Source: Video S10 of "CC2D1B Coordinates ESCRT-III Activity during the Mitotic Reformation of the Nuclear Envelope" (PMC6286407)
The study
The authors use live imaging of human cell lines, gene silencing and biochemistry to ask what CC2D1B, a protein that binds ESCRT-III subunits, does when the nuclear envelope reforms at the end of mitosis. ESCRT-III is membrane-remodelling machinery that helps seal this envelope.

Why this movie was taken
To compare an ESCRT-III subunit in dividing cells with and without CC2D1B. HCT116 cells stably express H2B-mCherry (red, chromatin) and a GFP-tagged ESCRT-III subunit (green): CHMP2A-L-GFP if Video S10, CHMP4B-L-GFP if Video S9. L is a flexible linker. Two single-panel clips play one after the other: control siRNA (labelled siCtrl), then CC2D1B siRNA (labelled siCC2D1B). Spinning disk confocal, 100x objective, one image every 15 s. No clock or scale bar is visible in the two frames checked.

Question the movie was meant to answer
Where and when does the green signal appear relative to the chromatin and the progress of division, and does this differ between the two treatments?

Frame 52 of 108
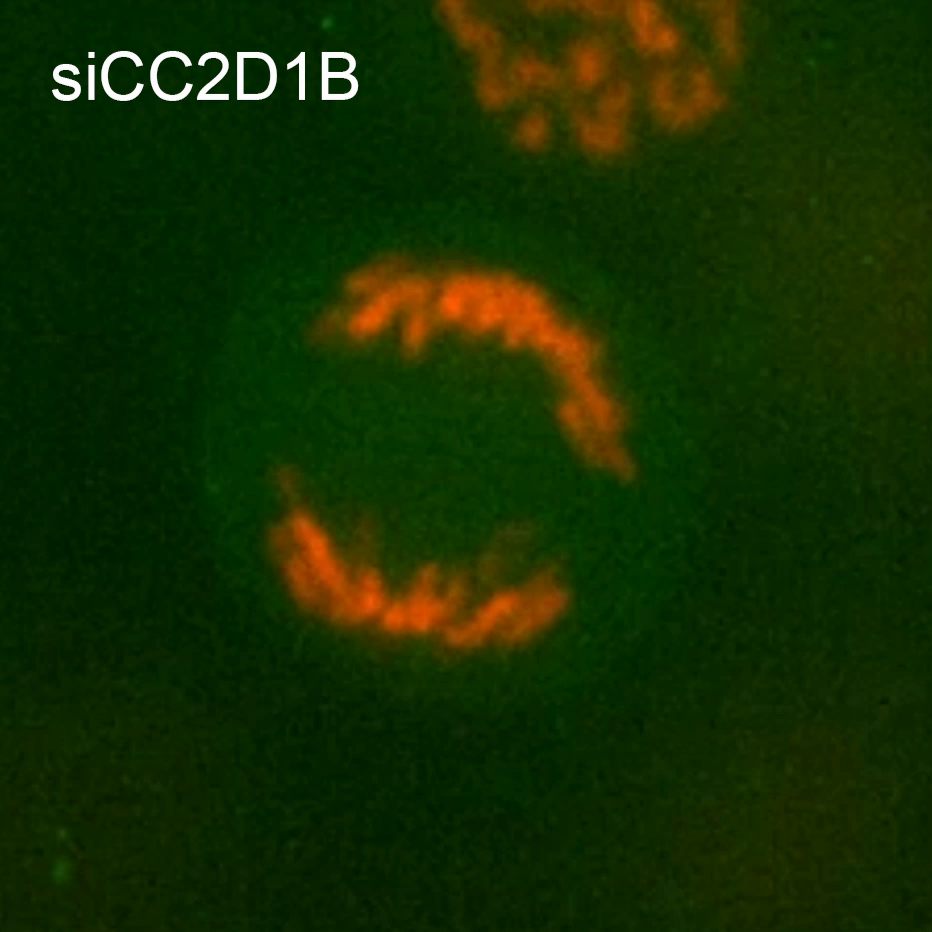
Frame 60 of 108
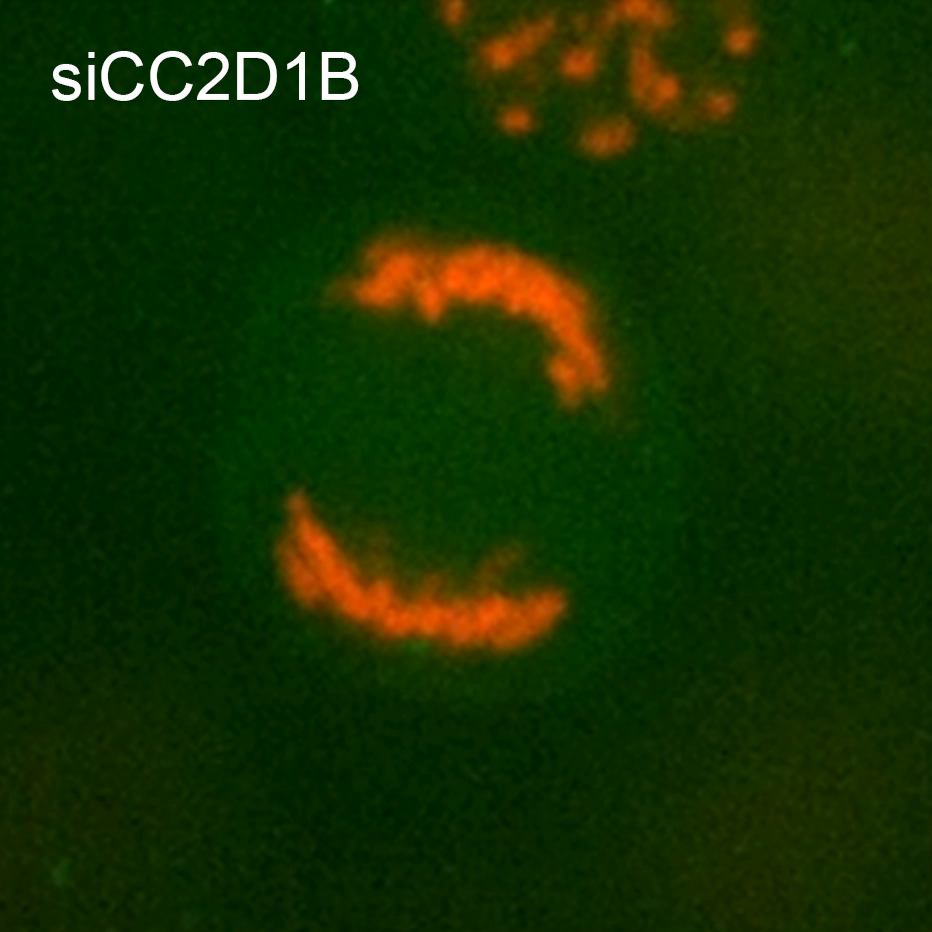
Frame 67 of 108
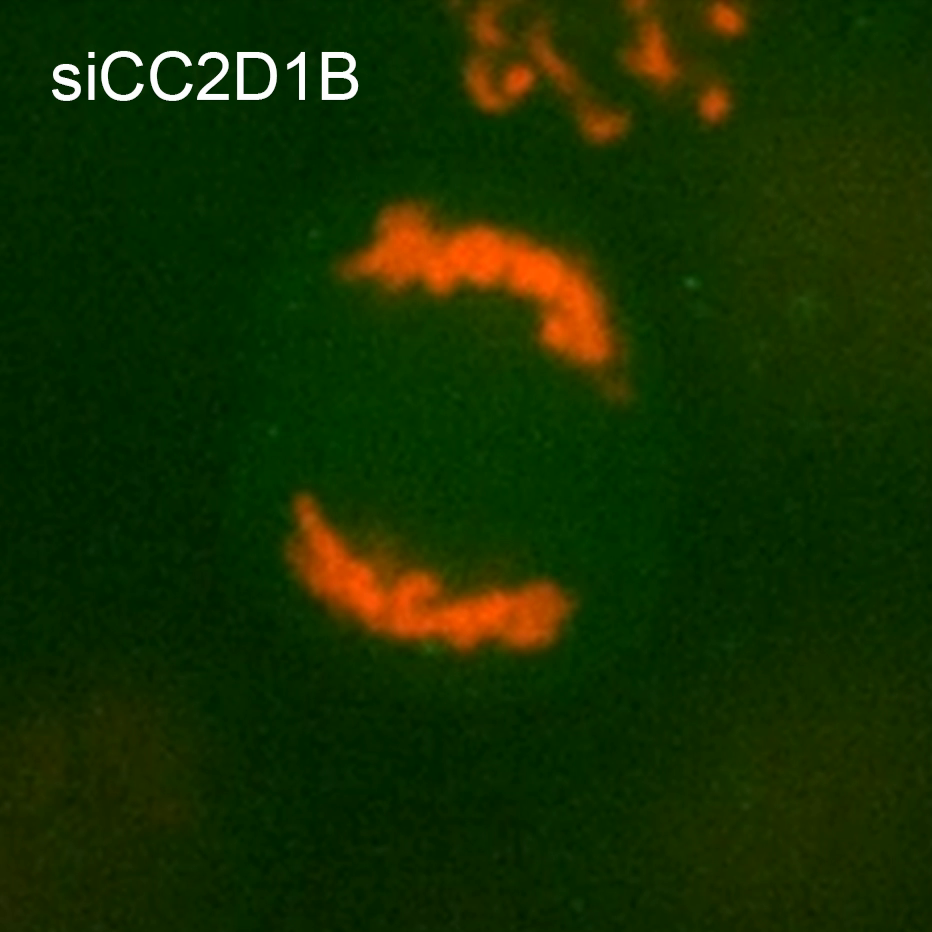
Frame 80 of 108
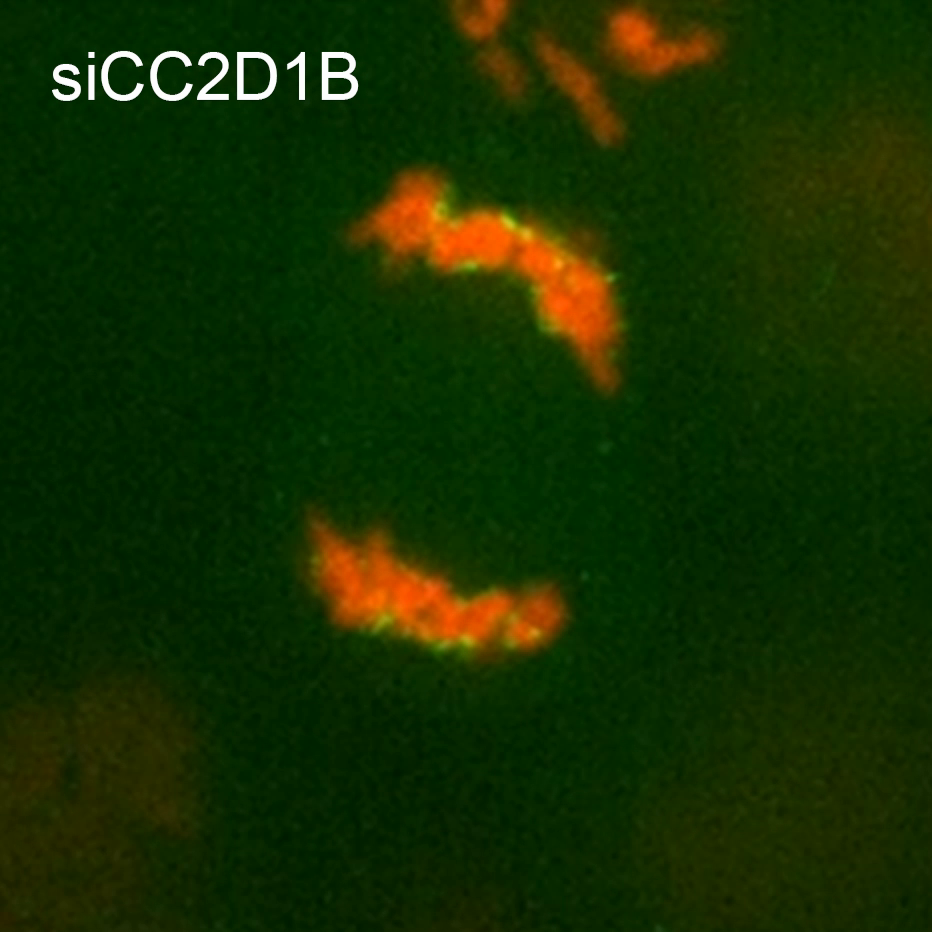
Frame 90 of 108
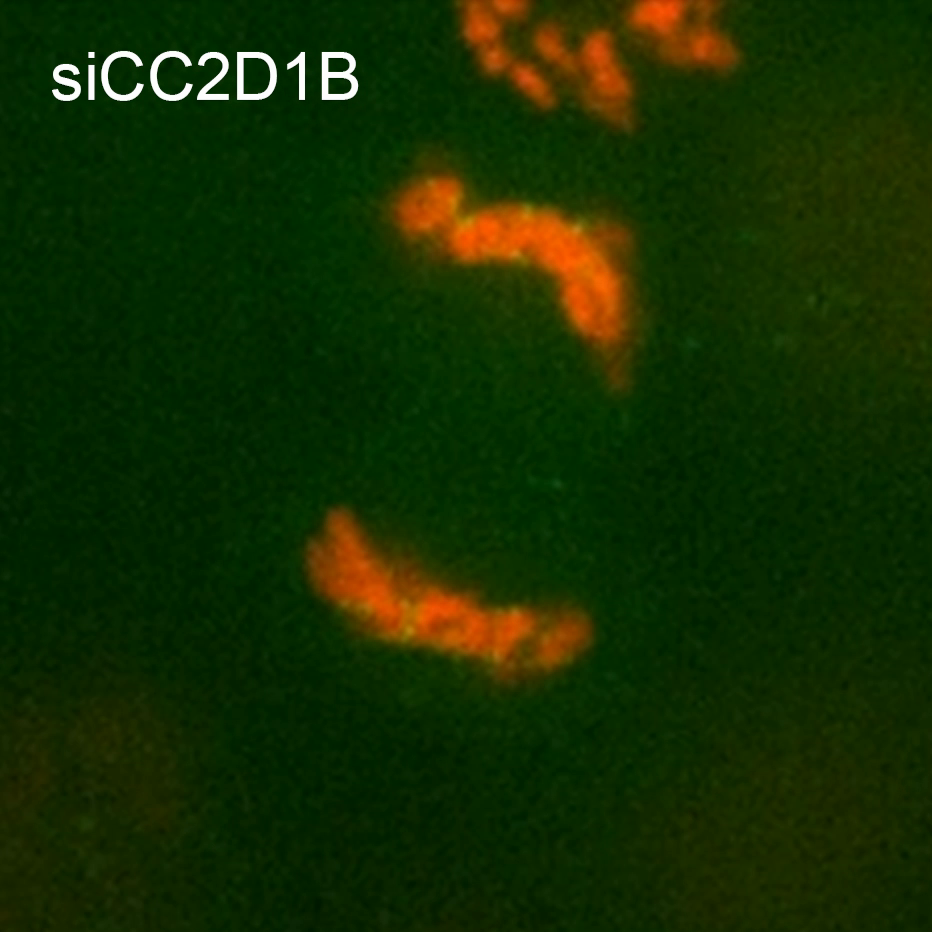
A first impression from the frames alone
ESCRT-III keeps nearly the same elapsed-time schedule in both cells while the depleted cell's furrow runs late. Frames: chromatin foci rise, peak and fade at similar times after each clip starts (control about frames 18-28, then 47-51; depleted about frames 70-80, then 90-99). The control's daughters are almost parted at peak assembly, whereas the depleted cell has no indentation at its peak and is still furrowing as foci fade. Inference: the 'premature' recruitment could be partly or wholly a delayed furrow and slower anaphase B. Two clocks may be uncoupled here, rather than one ESCRT-III step being advanced. The background does not mention a cytokinesis delay.

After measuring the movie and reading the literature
Late pinching may explain part of early ESCRT-III
In two of four example film pairs, cells lacking CC2D1B gather membrane-sealing proteins on their chromosomes at the same time after the clip starts as control cells but pinch in minutes later, so part of an arrival called early relative to pinching may be a late pinch, though the films do not show a true shared starting point.

When a human cell divides, ESCRT-III seals the new nuclear envelope while a furrow pinches the cell. The source paper finds that without CC2D1B, ESCRT-III arrives too early, with time zero set at furrow ingression. The first reader asked whether the furrow had moved instead. The decisive test, alignment to anaphase onset, cannot be run on these clips: they begin after it, with one cell per condition.

The observation itself is there. In the main movie, which is Video S9 (CHMP4B), foci half-rise at frames 24 and 23 in control and depleted cells and peak at 27 and 28, while midplane width falls below 80% at 10 v 20. Visible concavity comes near file frame 8 v 82-84.

Other movies divide. On the clip clock the furrow is later in 4 of 4 usable pairs, but the foci schedule matches in only 2 of 4. S8 (CHMP7) matches S9: half-rise 23 v 23, with cell shape changing at about 6-9 v 32-36. In S10 and S14 foci are 7 and 10 frames sooner as well, about as much as the furrow is late. HeLa S13 cannot be judged for furrow, and its foci peak sooner in the depleted cell.

Several measurements speak against a furrow-only reading. Uncertain start phase means the S9 shift of about 11 frames could be as little as 5 frames furrow delay with 6 frames of real advance. Foci precede chromatin re-expansion by more in depleted cells in 2 of 3 pairs, S9 included, and appear at shorter separation in 2 of 3. In S8 the control clip probably starts later in anaphase (by eye).

The paper already saw the confound. It reports that silencing adds 1 min between anaphase and furrow and says this does not completely explain the shift; Video S11 agrees, at about 1-2 min in one pair. Its furrow-free tests, emerin coverage of 72.6% rather than 89.6% at first CHMP4B and a shorter midzone, favour a true advance. I looked at Figs 4 and 5 and the supplement; Fig 6, the Spastin figure, was not opened and Fig S4 graphs were unavailable.

My conclusion is a mixture in unknown proportion: a later furrow plus a real, variable advance. What is seen is a late furrow on the clip clock in four single-cell pairs; its cause, its true size and its dependence on CC2D1B are untested. Little is left as new beyond a caution that two example movies, S8 and S9, look more furrow-delayed than the stated minute. Filming from metaphase with rescue would settle it.

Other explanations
1. Paper's model, true advance plus a 1 min furrow delay, with example cells extreme or differing in start phase: 28%. For: population curves, emerin coverage, Sec61beta, midzone, S11 (control split at 14, indent 15-16; depleted split at 46-47, indent 49-50; 1 min per frame). Against: later furrow on the clip clock in 4 of 4 usable pairs, beyond 1 min in each.
2. Delay only, no advance: 5%. For: S8 and S9 on the clip clock. Against: S10 and S14 on the clip clock, chromatin clock in 2 of 3 pairs, emerin coverage.
3. Start phase alone creates the S8 and S9 pattern, with no furrow delay: 7%. For: fits disagree by 6 to 14 frames between scalings. Against: in S9 the depleted start would have to be about 10 frames earlier, and the most extreme fit gives 5.
4. One-sided furrow, imaging plane, crowding or light damage delaying single cells by chance: not excluded; it would be a cause of the delay.

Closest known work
PMC6286407 (opened, source; nearest): reports the furrow delay and argues it explains only part of the shift. What is left as new is only the clip-clock breakdown of its own example cells, S8 and S9 especially, where the furrow shift looks larger than 1 min; n = 1 pair each.
PMC8324300 (opened): uses degree of furrow ingression at maximal GFP-CHMP7 as a proxy for mitotic-exit progress, and elsewhere times CHMP7 from RO-3306 addition. It shares the clock assumption but does not test CC2D1B in the passages found.
PMC12607486 (opened): review stating that CC2D1B controls ESCRT-III accumulation, nothing on furrow delay in the passages found.
PMC4697852 (not opened; abstract opening): Cc2d1b-deficient mice show no obvious phenotype.
A search for CC2D1B with furrow delay found no relevant paper.

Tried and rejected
Sister separation as phase clock: absolute and scaled fits disagree (S9 -5 v +1, S10 +9 v +1, S14 -6 v +8 frames). Midplane-to-pole ratio unstable when pole planes catch neighbours. Automatic plate tracing in S8 failed. HeLa S13: half-rise 33 v 31, peak 53 v 37, half-fall 66 v 49 frames, but control starts furrowed, so not counted; its earlier peak and fall are against an identical schedule. Noise autocorrelation does not fix scale between movies. A longer script returned nothing.

